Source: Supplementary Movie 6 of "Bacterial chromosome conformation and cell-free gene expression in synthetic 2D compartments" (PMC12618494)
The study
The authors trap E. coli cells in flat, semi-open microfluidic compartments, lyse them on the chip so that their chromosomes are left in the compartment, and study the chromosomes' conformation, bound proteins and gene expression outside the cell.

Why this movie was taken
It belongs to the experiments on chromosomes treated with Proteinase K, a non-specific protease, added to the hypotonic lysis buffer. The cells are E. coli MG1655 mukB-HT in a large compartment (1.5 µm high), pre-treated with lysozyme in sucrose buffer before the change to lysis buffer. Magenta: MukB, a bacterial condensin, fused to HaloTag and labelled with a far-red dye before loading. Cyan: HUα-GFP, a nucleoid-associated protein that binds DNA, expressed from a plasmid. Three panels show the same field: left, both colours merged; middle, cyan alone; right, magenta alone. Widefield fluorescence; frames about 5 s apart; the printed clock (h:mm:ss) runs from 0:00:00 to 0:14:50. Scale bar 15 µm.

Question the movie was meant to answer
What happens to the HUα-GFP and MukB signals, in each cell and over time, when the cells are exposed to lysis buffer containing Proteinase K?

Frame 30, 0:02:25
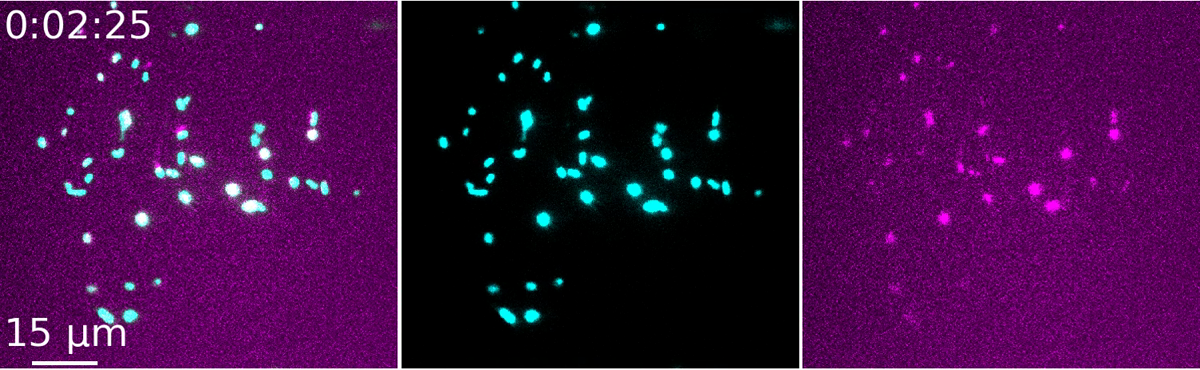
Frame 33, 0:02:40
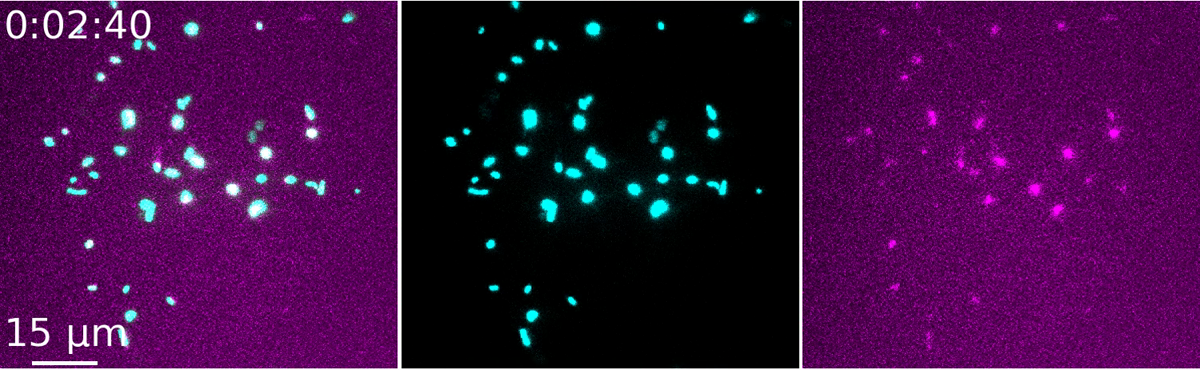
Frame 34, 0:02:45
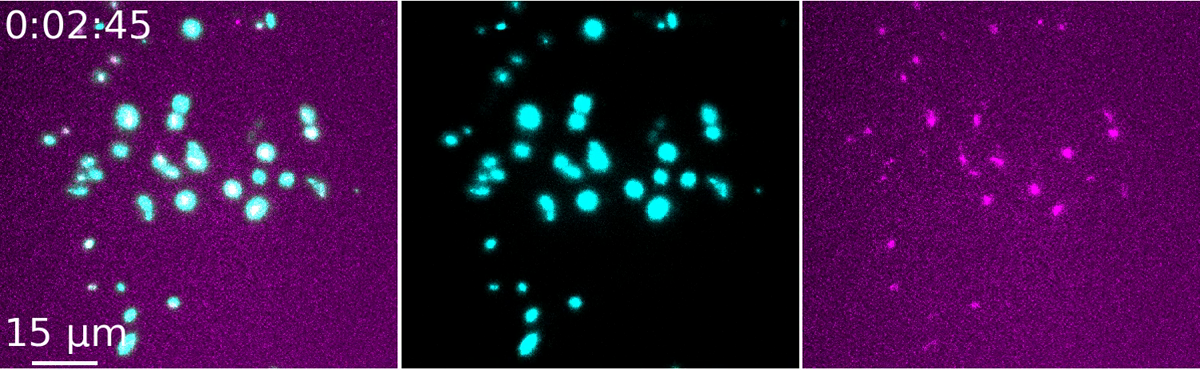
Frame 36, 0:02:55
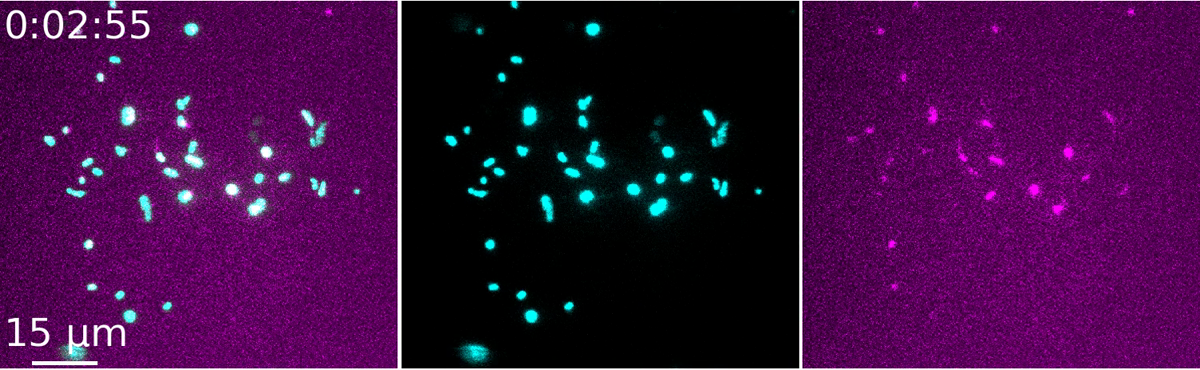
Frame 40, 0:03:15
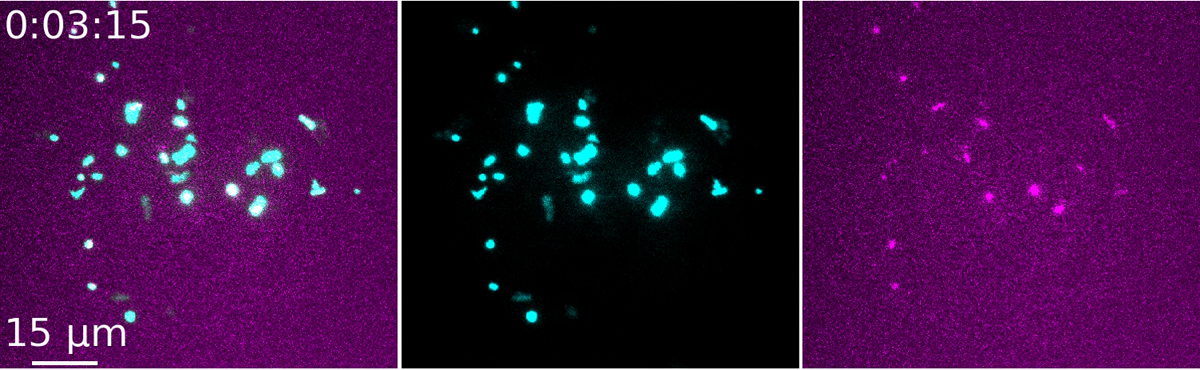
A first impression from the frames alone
MukB signal is lost before HU, in bursting cells and on already released chromosomes. Seen: the strong MukB focus disappears within about one 5 s step while HUα-GFP enlarges and is still saturated; HU then fades over tens of seconds. In the unsaturated haze MukB falls about 20 s before HU, so display clipping alone does not create the order. In the paper's protease-free Supplementary Movie 2, MukB foci persist for at least eight minutes on a released chromosome, so lysis alone is a poor explanation. Inference: a few cuts may free a large MukB complex, whereas abundant, rebinding HU prolongs its signal; a lower detection margin for MukB is the main rival.

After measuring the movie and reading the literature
MukB signal disappears before HU when cells burst
In 21 of 23 bacteria bursting in protease-containing buffer, the tagged condensin MukB was clearly lower than HU within one 5-second frame, but most of that drop is expected because most MukB leaves the cell on lysis anyway, and the cause of the remaining difference is untested.

When an E. coli cell bursts in Proteinase K, its MukB spot goes out almost at once while the HU-labelled chromosome spills out and fades. In the first frame after the drop MukB was clearly lower than HU, each relative to its own start, in 21 of 23 bursts, and none clearly reversed; averages were 19% and 95%. In the next frame the order was clear in 18 of 23, at 7% and 60%. By the fifth frame the difference was no longer significant. HU is clipped by the display in most cells, but among the nine unclipped in the second frame the order was still clear in five. The order in bursting cells is real in this one movie.

The earlier haze is weaker evidence. Two of its three compact MukB spots sit where HU is dark, so they are probably unlysed cells with little HU-GFP. A faint diffuse MukB signal falls ahead of HU, but the fitted 12 s lag has an interval of -4 to +16 s.

The tests that would settle the cause (swapped tags, matched MukB/HU lysis without protease, raw unclipped traces, a dose series) cannot be run on these movies. What can be said is that most of the drop needs no protease: the paper reports that 80-85% of MukB leaves on lysis while most HU stays. The first reader's view that lysis is a poor explanation is therefore mostly wrong, although protease-free loss takes tens of seconds and here it takes one frame.

What lysis does not explain is loss of the remainder, since foci survive in protease-free cells. That remainder is small: 10 ± 4% above a late floor of 9%, and nil in the next frame, while HU keeps 64% over the same step. The contrast is suggestive, not firm.

Quick loss is not special to MukB. With protease, 17 of 24 objects carrying RNA polymerase with the same HaloTag fell to 20% or less within 4 s, although 4 of 24 had not by 10 s. So HU-GFP may be the slow one, by DNA shielding, abundance and rebinding, or a tougher tag. All of these are untested, since tag and protein change together. Ligand-bound HaloTag resists lysosomal proteases, which counts somewhat against tag destruction.

The source paper already shows the order in one cell in Supplementary Fig. 11a, while the passages I read describe only fast loss of both. What is added here is the count and the split between lysis loss and the remainder. The finding is real, largely explained by the paper's own numbers, and of low interest.

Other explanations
1. Clipping or weak MukB signal makes the order: for, HU is clipped in 21 of 23 cells at +1, and MukB noise is 0.09; against, 21 of 23 differ clearly at +1 and 5 of the 9 unclipped cells at +2. About 5% for the whole order, about 30% for the bound remainder.
2. MukB-specific release by a few cuts of a large complex (first reader): for, the remainder goes fast; against, 17 of 24 RNAP-HaloTag objects are also lost within 4 s, and lysis explains most of the amplitude. About 15%; untested.
3. Tag difference: for, both fast fusions carry HaloTag, the slow one GFP. Against, ligand-bound HaloTag resists lysosomal proteolysis (PMC9385206), although this is another protease mix and does not cover the linker. About 40% as a contributor; untested.
4. HU shielded by DNA, abundant and rebinding: compatible; about 45% as a contributor; untested. HU half-time tends to shorten in later bursts (median 3 frames to frame 46, 1 after; rho = -0.39, p = 0.06, not significant).
5. Bleaching: against, each cell loses MukB at its own burst while unlysed cells keep it. Under 3%.
6. Chromosome moves away or out of focus: against, HU stays in place after MukB is gone in the three cells viewed. Under 3% there.

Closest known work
Nearest: PMC12618494 (the source, opened): Supplementary Fig. 11a shows the same order in one cell, and the text gives the MukB loss on lysis. What is left as new is only the count over 23 cells and the separation of lysis loss from the bound remainder. PMC11873781 (opened by passages): bulk dye-labelled B. subtilis protein leaves DNA within seconds of on-chip lysis; the passages read have no MukB/HU or protease order. PMC9385206 (opened by passages): ligand-bound HaloTag resists lysosomal proteolysis; bears on the tag rival only, in mammalian cells. Searches of titles and abstracts found no closer precedent, a limited search.

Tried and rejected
My first version counted 24 of 25 Movie 5 objects as equally fast; that was the number aligned, and the correct count is 17 of 24 within 4 s. Its 'about 20 s before HU' alternative for the haze was not supported. Two of three haze spots rejected as released MukB. Haze sub-region fits failed on bad starting values. A first tracing script crashed. Movie 2 loss could not be quantified because the cell is saturated before lysis. Movie 4 ratio (about 1.0) is crude because of crowding and clipping.

